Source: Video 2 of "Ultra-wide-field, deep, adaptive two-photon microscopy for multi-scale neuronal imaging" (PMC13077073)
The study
The authors build a two-photon microscope (ULTRA) with a custom 8-mm-field, 0.5 NA objective, adaptive optics and large-area detectors, and test it on structural and calcium imaging in the brains of living mice.

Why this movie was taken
It is the calcium imaging test with a conventional wide field (Fig. 4a), the first of several field layouts tried. The animal is an awake, head-fixed transgenic mouse with a 5-mm cranial window, expressing the calcium sensor GCaMP6s in cortical neurons under the Thy1 promoter (brighter when calcium rises). No treatment is described. One greyscale panel shows a single imaging plane in layer 2/3 covering parts of both hemispheres. The field is 4 × 4 mm, recorded at 1400 × 1400 pixels and 5.46 Hz; the depth is given as about 190 µm in the text and 240 µm in the figure legend. The file is resized, has many repeated frames, and shows no clock or scale bar in the frames supplied, so playback speed relative to real time is unknown.

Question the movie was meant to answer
What calcium signals can be seen in cortical neurons of an awake mouse across a field this wide, and where and when do they change?

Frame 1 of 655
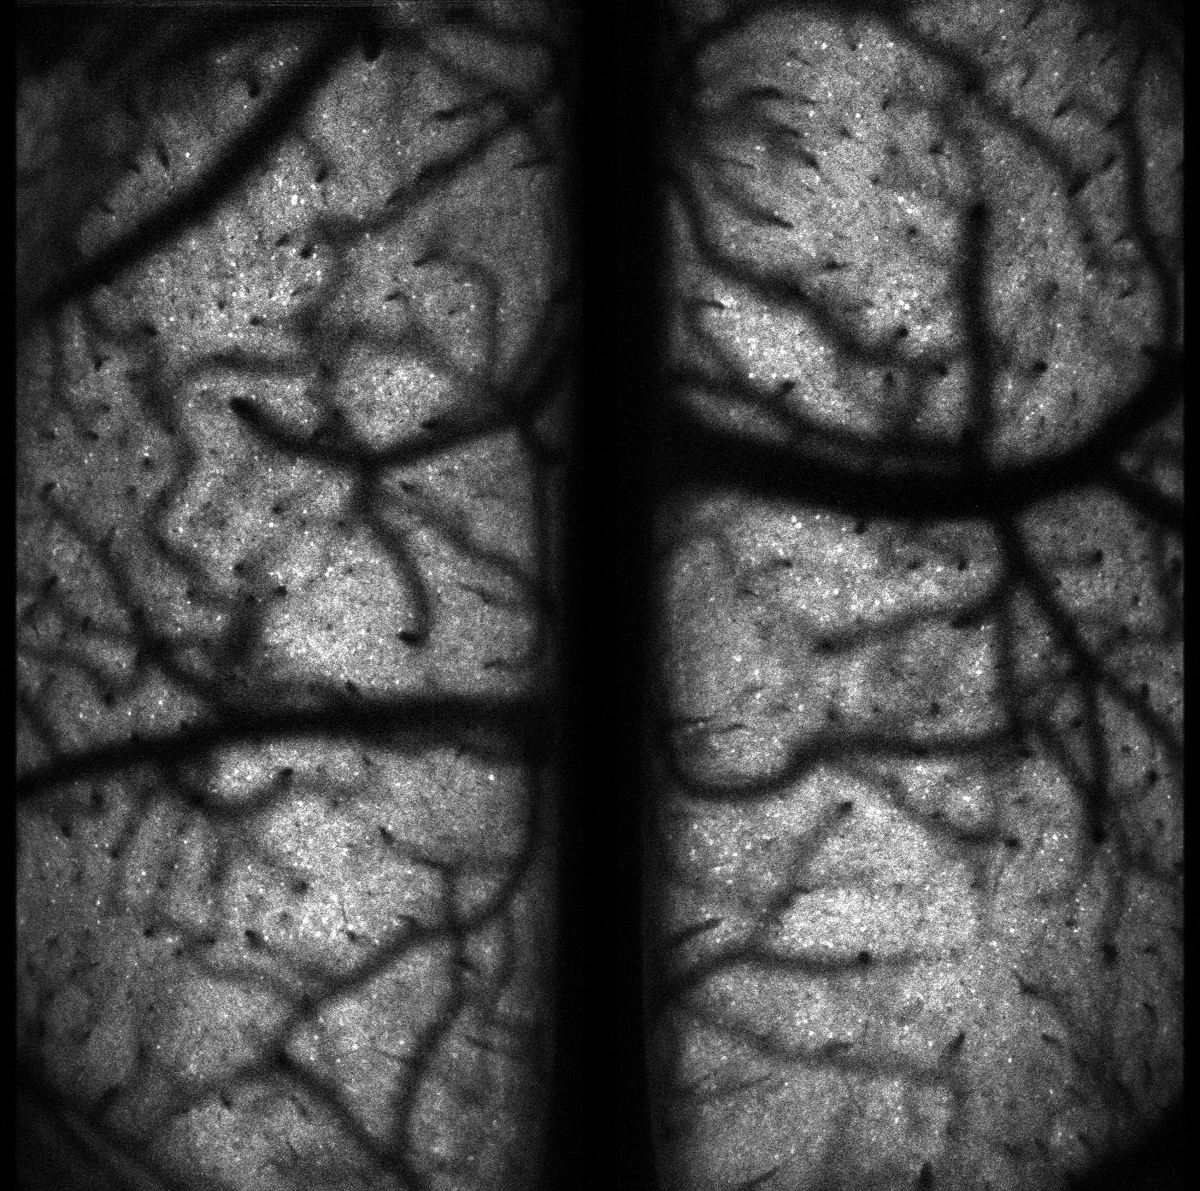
Two cortical hemispheres of an awake mouse lie on either side of the midline, where the superior sagittal sinus most likely casts the broad dark band. Large surface vessels, some probably veins draining into it, branch over the cortex. Blood carries no GCaMP6s, and surface vessels block excitation and emission light, so they shadow layer 2/3 below; the small dark dots and short streaks are probably vessels diving into the tissue.

Between the vessels, the Thy1 promoter drives GCaMP6s, in other work mainly in excitatory pyramidal neurons. When such a neuron fires, voltage-gated channels admit calcium, which binds the sensor and brightens it; pumps and exchangers then clear the calcium. In Thy1-GCaMP6s mice the signal takes roughly 0.4 to 0.65 s to fall by half (PMC4177405), and under population imaging isolated spikes are mostly missed (PMC8060029), so at 5.46 Hz it reports bursts better than single spikes. The recording asks which neurons become active, and whether distant areas or both hemispheres change together.

At this moment, scattered bright points, probably cell bodies, stand out in both hemispheres from a grainy glow that is probably neuropil, the mesh of dendrites and axons. Its patchiness follows vessel shadowing and perhaps expression. One frame cannot separate a firing neuron from one rich in sensor, so this is only a reference, not evidence of silence or activity.

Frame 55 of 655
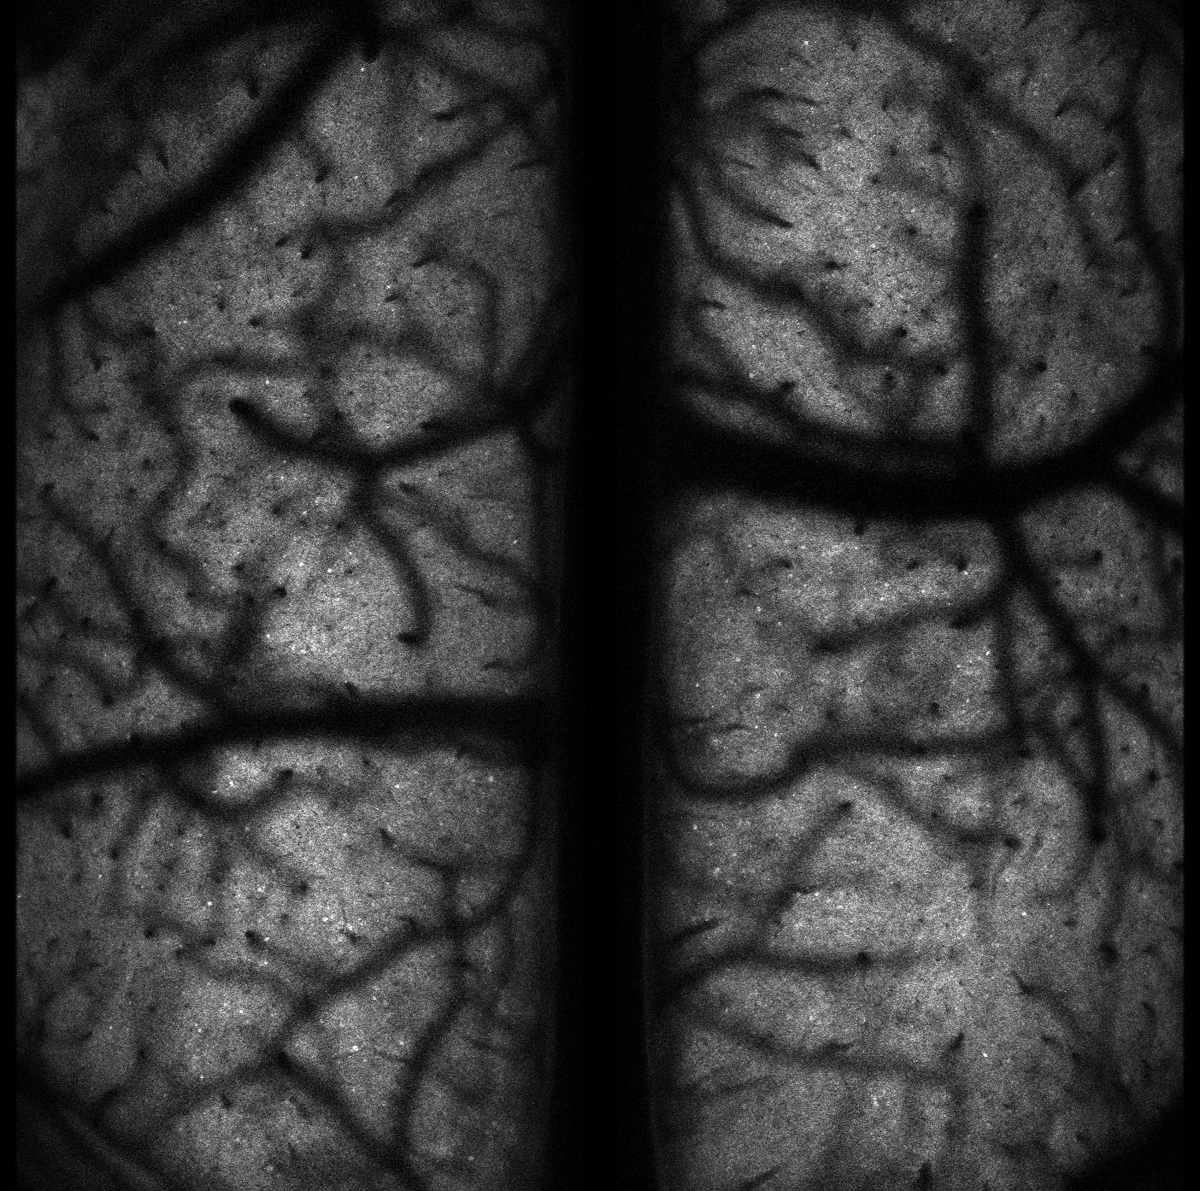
Layer 2/3 of both hemispheres was already active at the start and has now gone quiet, so much of the opening brightness reflected transient calcium rather than high sensor content. Calcium first sags almost to the resting level around frames 17 to 19, recovers within a few frames, and stays high until it collapses between about frames 49 and 55. The neurons beside the large oblique vessel and those across the midline dip, recover and fall together, with no hemisphere clearly first. Probably a shared drive ended, firing stopped, and pumps and exchangers cleared the calcium.

The change is not uniform: the tissue beside the oblique vessel falls from roughly 40% above its quiet level, while that beyond the transverse vessels falls from about 10 to 20% above. A few cells still stand out beyond the transverse vessels, including a short row beside a vessel branch, so the cortex is dim but not silent.

While the cortex was active the brain jittered by a few micrometres, and the jitter stops as the calcium falls. A shared drop in movement or arousal could explain both. Changes in focus or blood volume could add to the dimming, but not easily its regional pattern.

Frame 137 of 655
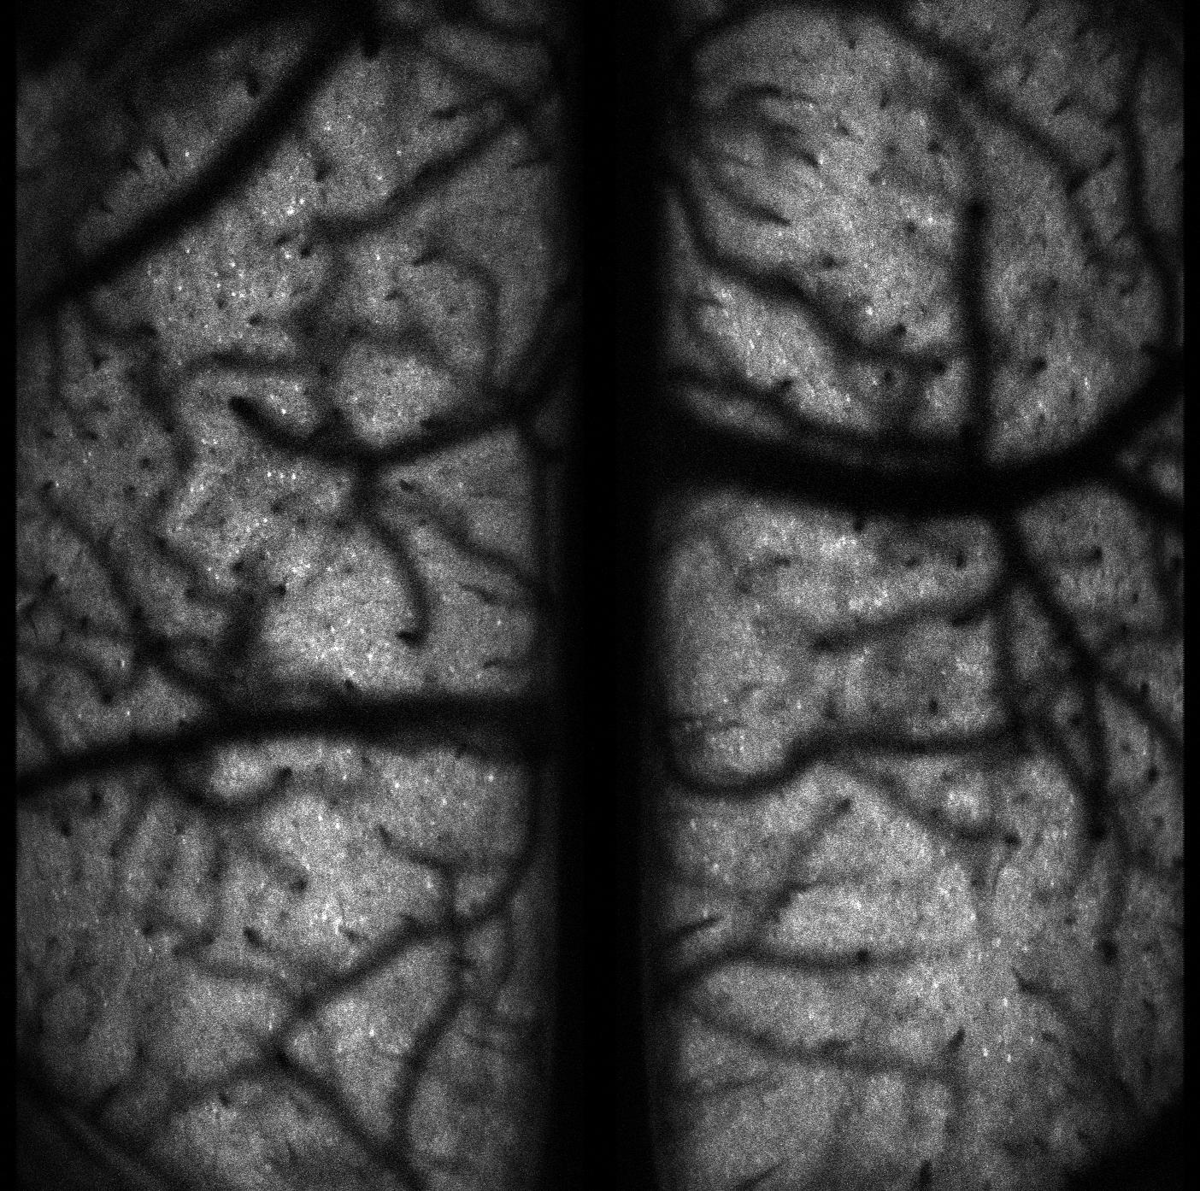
Layer 2/3 neurons go through two surges of calcium with a lull between them (about frames 63 to 107, and from 119). Each surge begins in both hemispheres together and peaks within a few frames: tissue beside the large oblique vessel and the lateral tissue across the midline both rise by more than 50%, and the medial tissue across the midline by about 30%. The signal then settles to a lower, fluctuating plateau, as expected if an onset burst gives way to weaker sustained firing. At this moment the second surge is on that plateau, with many cell bodies still bright.

The return to one territory favours a repeatedly recruited network. The bilateral rise suggests a shared input, perhaps arousal or movement, which in other mice coordinates neurons across dorsal cortex (PMC11136495). The brain jitters by several micrometres throughout the active periods, stretching cell bodies in one direction, and lies still in the lull; this fits movement but also alters apparent brightness.

The short row beside the vessel branch across the midline is hard to pick out now, but the tissue around it gains calcium in both surges and its cells are smeared, so its loss need not mean that these neurons fell silent.

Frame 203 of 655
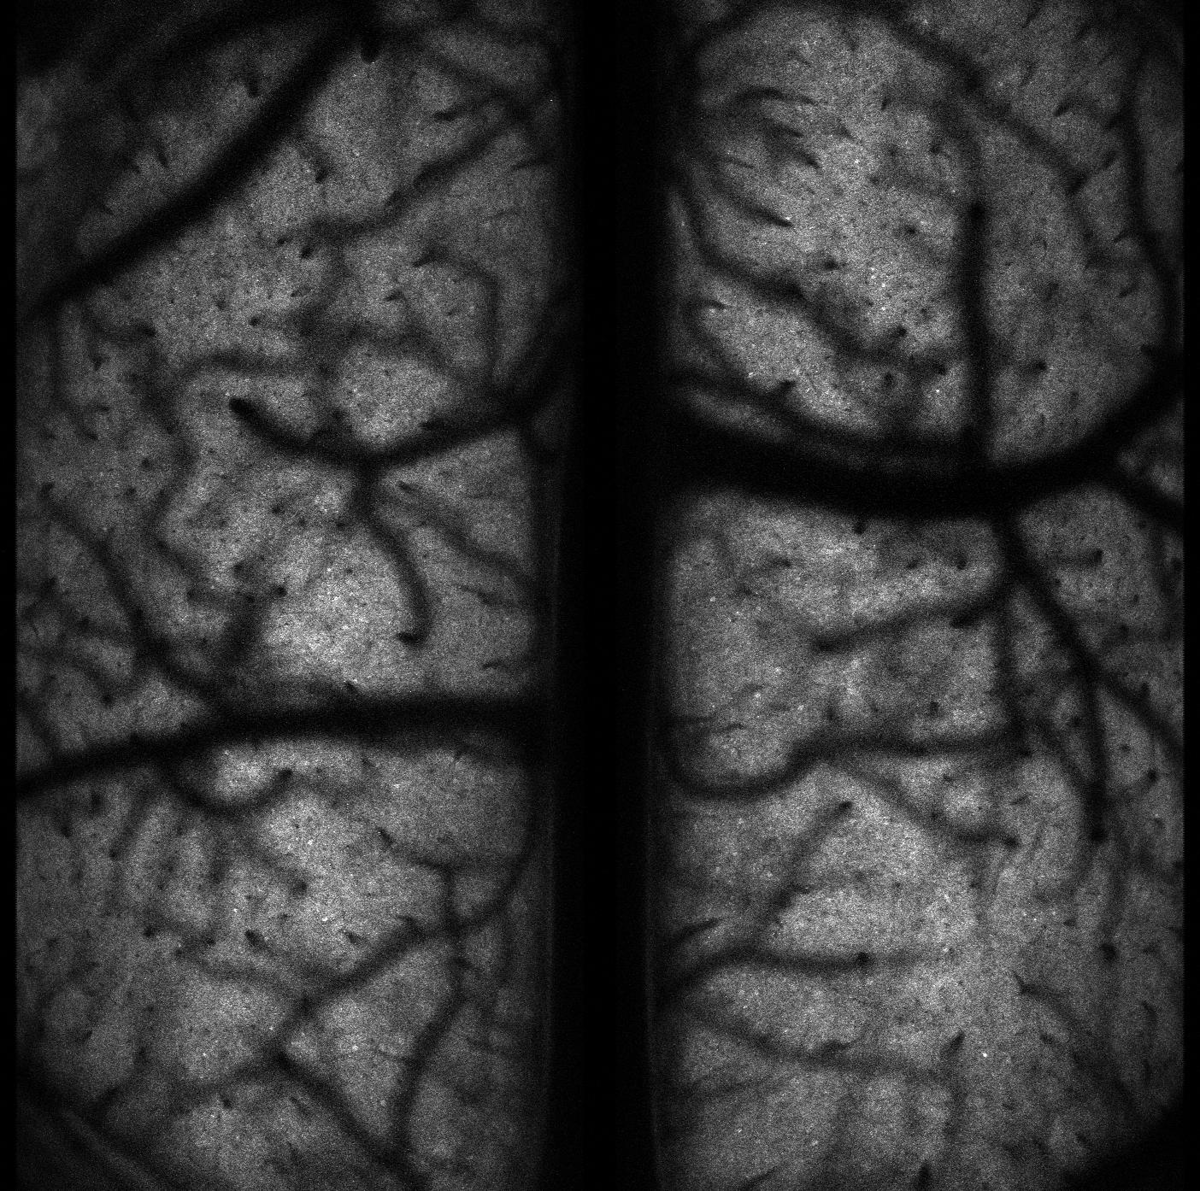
The second surge strengthens once more in both hemispheres before the network goes quiet. Medial layer 2/3 neurons across the midline, already active since the surge began, light up most strongly around frame 149; just beyond the broad transverse vessel the tissue then reaches nearly 40% above its quiet level, its highest of the surge, as cells beside the large oblique vessel rise again too. The fading I described last time was therefore a dip within a sustained episode. These cell bodies look rounder than the stretched ones before, so motion blur alone is unlikely to explain their brightness.

The signal then drops to its resting level by about frame 155 and stays there for the rest of the interval. The tissue beside the oblique vessel and lateral to the midline falls first; that beyond the transverse vessels lags by a frame or two. Brain jitter ends as the fall begins, and the tissue then lies almost still. Probably a shared drive tied to movement or arousal ended and calcium was cleared, though unknown playback speed prevents measuring the sensor's decay. A few medial cells and a small cluster beyond the broad transverse vessel remain visible; they may be still active or simply rich in sensor.

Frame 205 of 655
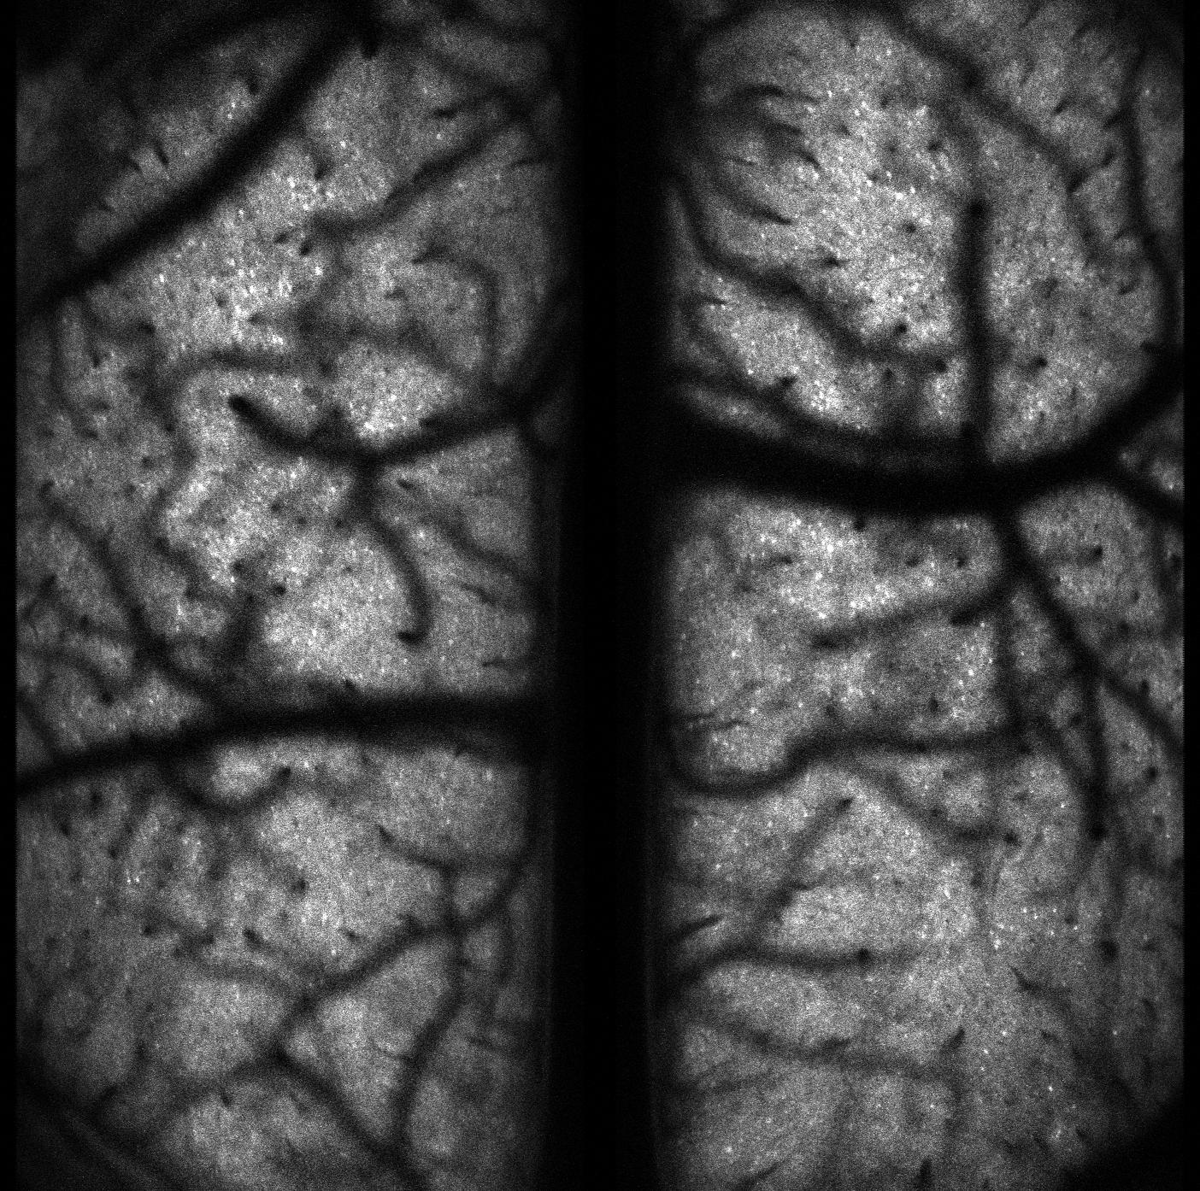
The quiet phase ends abruptly: layer 2/3 neurons in both hemispheres gain calcium nearly together, within two movie frames. Dense cell bodies reappear beside the large oblique vessel, where the tissue brightens by about half, and around the branching vessel, where it gains about a third. Across the midline they reappear on both sides of the broad transverse vessel, and lateral tissue brightens by about 60%.

This is a third recruitment of much the same territory, again with no hemisphere clearly ahead. A shared drive, perhaps arousal or movement, or callosal coupling could explain it. Because GCaMP6s rises more slowly than spikes and the playback rate is unknown, the order of firing is hidden; a skipped stretch of recording could also make the onset look sudden.

The gain is regional: beyond the transverse vessel in the oblique-vessel hemisphere the tissue gains only about 15%, arguing against a uniform illumination change. The brain, almost motionless through the lull, shifts by about 8 micrometres at this same moment, and stretched cell bodies show it still moving. Some cells may have changed focus, but motion alone poorly explains such uneven, widespread brightening.

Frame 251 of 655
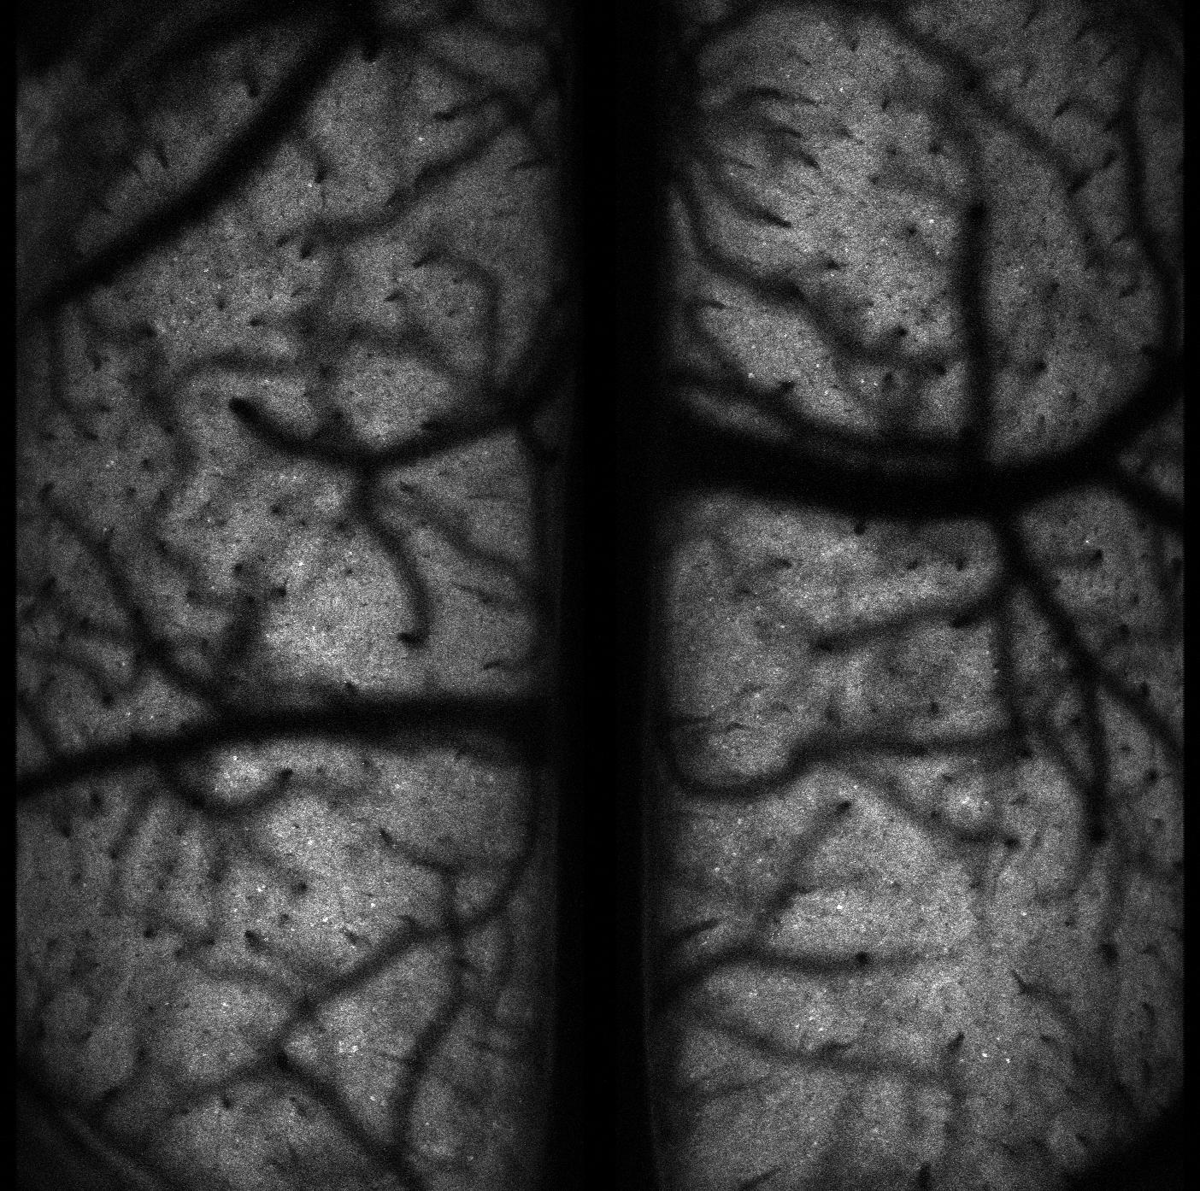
The third surge keeps pace with the brain's movement and then collapses in both hemispheres. After an onset peak, calcium settles to a lower plateau with small rebounds around frames 225 and 235, shared by cells on both sides of the broad transverse vessel. Many medial neurons stay bright in the steadier frames, where their outlines are round, so these are active cell bodies rather than motion artefacts; repeated bursts probably sustain them. Jitter of a few micrometres recurs until about frame 241, just as calcium begins to fall, and then the tissue lies still. Calcium reaches its resting level by about frame 245, suggesting that one drive, probably movement or arousal, supported both.

The fall reaches every region, including the tissue beyond the transverse vessel in the oblique-vessel hemisphere, which drops from about 17% above its quiet level, much like the tissue around the branching vessel. These regions and the medial strip beyond the broad transverse vessel dim last, by a frame or two. Small clusters now stand out there. A darker background and a still brain make steady, sensor-rich cells easier to see, so these clusters need not be newly active.

